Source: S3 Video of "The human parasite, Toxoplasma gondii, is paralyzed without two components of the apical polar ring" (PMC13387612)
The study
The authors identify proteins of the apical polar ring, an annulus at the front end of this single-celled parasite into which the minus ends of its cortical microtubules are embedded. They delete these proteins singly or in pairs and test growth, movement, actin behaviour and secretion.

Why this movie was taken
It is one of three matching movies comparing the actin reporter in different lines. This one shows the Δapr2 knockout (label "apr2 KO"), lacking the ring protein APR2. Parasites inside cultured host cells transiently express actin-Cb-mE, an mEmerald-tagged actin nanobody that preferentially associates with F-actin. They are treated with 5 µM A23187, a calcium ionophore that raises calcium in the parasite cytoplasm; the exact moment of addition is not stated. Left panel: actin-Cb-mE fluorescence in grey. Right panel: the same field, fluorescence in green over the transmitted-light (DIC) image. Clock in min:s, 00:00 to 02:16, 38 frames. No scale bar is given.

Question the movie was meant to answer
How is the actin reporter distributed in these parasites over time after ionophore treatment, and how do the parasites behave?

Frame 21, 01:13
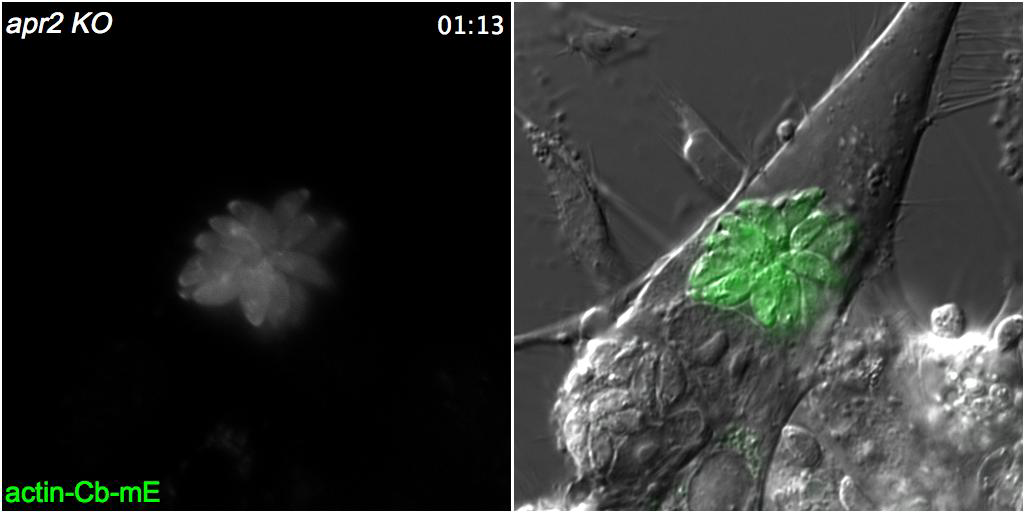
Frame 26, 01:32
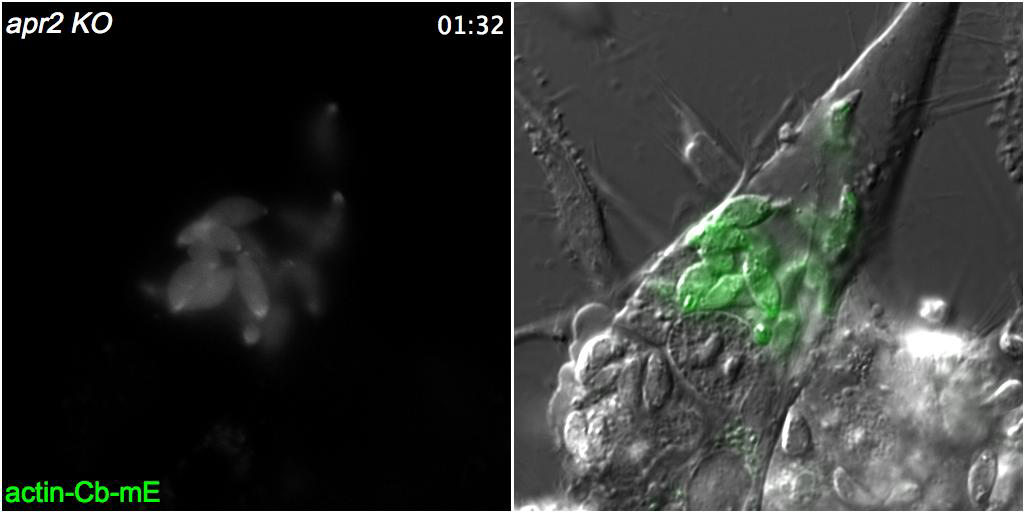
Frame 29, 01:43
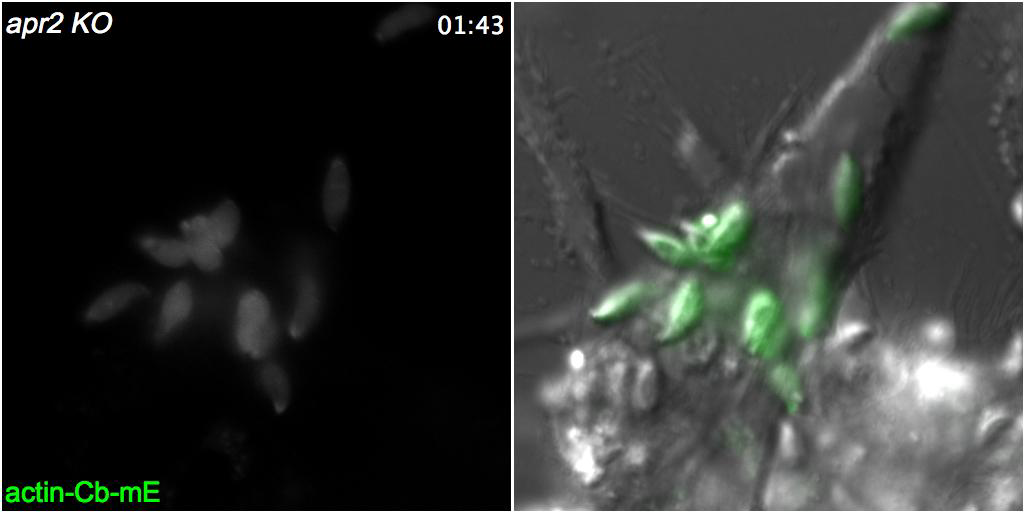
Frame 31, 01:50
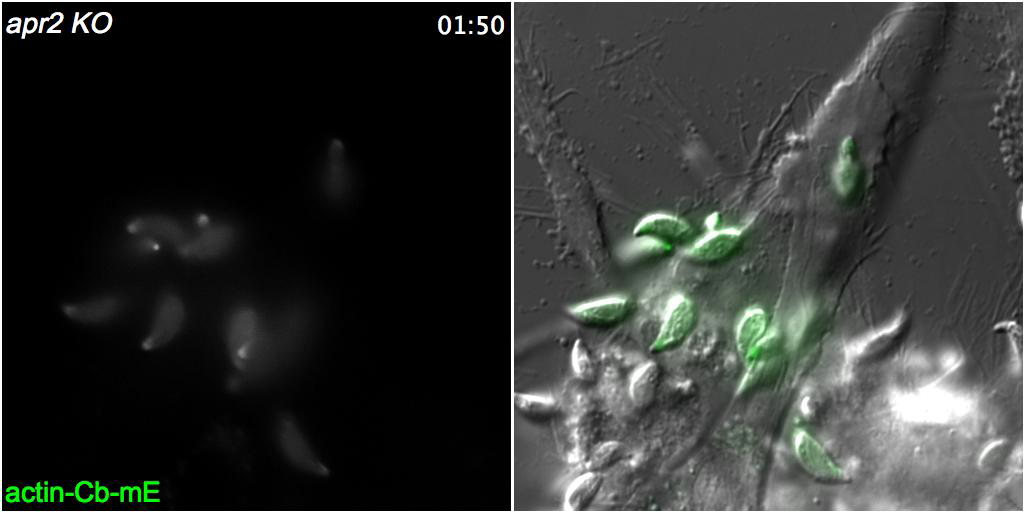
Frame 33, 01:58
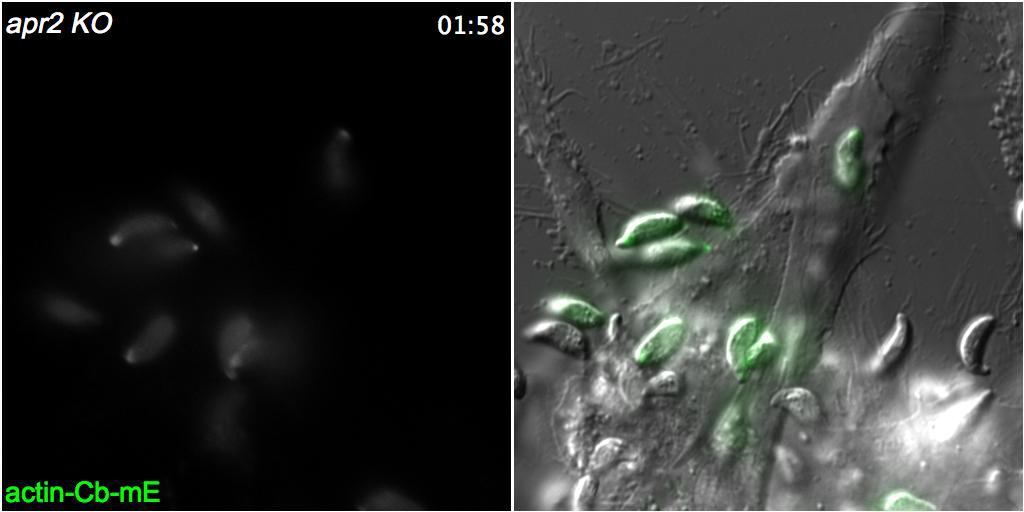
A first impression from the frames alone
The leader's actin spot changes from front to rear within about 4-7 s as it glides fast. Seen: the leader has a leading-end spot at 01:32, no clear spot at 01:36 and a compact trailing spot at 01:39 and 01:43. Inference: the apical pool may have been released rearward as a pulse, roughly one body length in a few seconds, which would mean that rearward transport without APR2 can be fast once started. The defect would then be in initiation (a gate at the ring) rather than in motor speed. A focus change revealing an older basal remnant is the main alternative.

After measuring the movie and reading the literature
Apparent actin spot switch is probably focus
In one gliding Toxoplasma parasite lacking APR2, an actin spot seems to jump from front to back, but the front spot is still there when the back spot is seen, and changing focus may explain why the back spot was not seen earlier.

When calcium rises, Toxoplasma makes actin filaments at its front tip and myosins carry them backwards; in normal parasites the reporter collects as a dot at the rear (established; PMC6372287). In the APR2 knockout the source paper reports a cap at the front, although these parasites still glide out. The first reader saw the leading parasite's spot change from front to rear within seconds and proposed a fast rearward pulse, making APR2 a gate for entry.

What decides this, sub-second or 3D imaging, does not exist here. The case is one parasite in three frames.

The images are partly as described. The tip spot is clear at 01:32, nothing stands out at 01:36, and a bright compact spot marks the rear at 01:39. But the front spot is still there at 01:39, and at 01:43 the rear is only slightly brighter than the body. Both ends are labelled at once in the best-focused frame, so it is not a clean switch.

Focus changes across these frames: the body is blurred at 01:32, softer at 01:36 and sharper at 01:39, and the rear cannot be judged at 01:32. The second parasite on the same host process gives a control: its tip spot nearly vanishes at 01:39-01:43 and returns at 01:47 as the sharp plane moves from body to tip. Real loss and refilling there is possible.

Whether the rear dot was already present is not settled. Blurring the 01:39 image to match 01:36 predicts a small rear bump at the blur estimated from edges, and none is seen, which counts against it; slightly stronger blur would hide it. Counting does not give strong help either: 6 of 28 body views, 4 of them uncontaminated and belonging to 3 parasites, show both ends; at 01:36, 0 of 5 do. Only the leader's poles are known in those.

I therefore give about 60% to a pre-existing rear dot revealed by focus, 25% to real build-up with the cap retained, and 10% to a pulse. Even real transport would be ordinary in speed: single actin molecules average 4.8 µm/s in normal parasites. A gate at the front, and disrupted flow after APR2 loss, are in print.

Neither the wild-type nor the ΔkinesinAΔapr9 movie shows a switch on sampled frames. Fig 6B marks only front caps and S6 Fig shows gliding trails without actin. What remains is small: one knockout leader with a front cap and a rear dot together, worth a z-stack.

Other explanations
1. Real basal build-up between frames 26 and 28 with the apical cap retained, no discrete pulse, about 25%. FOR: frame 27 lacks the expected bump and frame 28 has a strong dot; WT forms a basal dot in under 30 s (PMC6372287). AGAINST: the rear in frame 26 is unreadable and frame 27 is blurred; the dot falls to 84 of 1844 one frame later, so it is itself focus- or tilt-sensitive, or short-lived.
2. Rearward pulse of the apical pool (first reader), about 10%. FOR: order front, none, rear; one body length in 4-7 s fits published actin speeds (4.8 um/s). AGAINST: the front spot persists; its change (about 230 units) does not match the rear's 1844, although focus limits this sum; nothing is seen in transit.
3. Spot shed by the parasite or left on the host, about 3%. FOR: the DIC overlay puts it just behind the body and it is faint next frame. AGAINST: DIC and fluorescence are taken at different moments; in fluorescence it sits on the body end and nothing is left at the old site in frame 29.
4. Mistaken identity, under 2%. AGAINST: one isolated body with total fluorescence 36740, 37138, 40818.

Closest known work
Nearest: PMC13387612 (source, passages opened): same movie and apical cap with motility retained; does not discuss a rear dot or switch in Δapr2.
PMC6372287 (opened): apico-basal F-actin flux; stimulated WT forms a single basal dot in under 30 s; MyoA-KO stalls F-actin at the conoid/IMC junction. No APR2 mutant in the passages read.
PMC12671742 (opened): cites earlier work that lowering APR2 severely disrupts the apico-basal F-actin flux, and describes conoid dynamics as gatekeeper for F-actin entry; the gate idea is therefore already in print. The primary APR2 paper (Ren et al., PNAS 2024) was not found or opened, so it may already show basal dots.
PMC9436145 (opened): basal actin-Cb-mE in 100% of WT and weaker basal signal in about 42% of Δakmt after A23187.
PMC11631758 (opened): single actin molecules at mean 4.8 um/s, as often forward as rearward.
PMC12663574 (opened): apical-basal flow model; no similar event in the passages read.
LEFT AS NEW: at most, one Δapr2 leader with both an apical cap and a rear dot in one frame.

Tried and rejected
Travelling bump in frames 26-28: none, but 3.7 s sampling and blur could not resolve one. Front-to-rear mass balance: does not match, weak because of focus. Spot left on host: nothing at the old site. Identity swap and repeated frames: rejected. My first statement that blur of sigma 4 hides both spots was too strong: the front merges, but the rear still leaves a small rise in the mean profile. My first statement that several rosette parasites have both spots did not survive measurement: 0 of 5 in frame 27. First spot listing was swamped by panel borders and redone. WT spot/body ratios (up to 13.9) are not compared because display scaling differs.

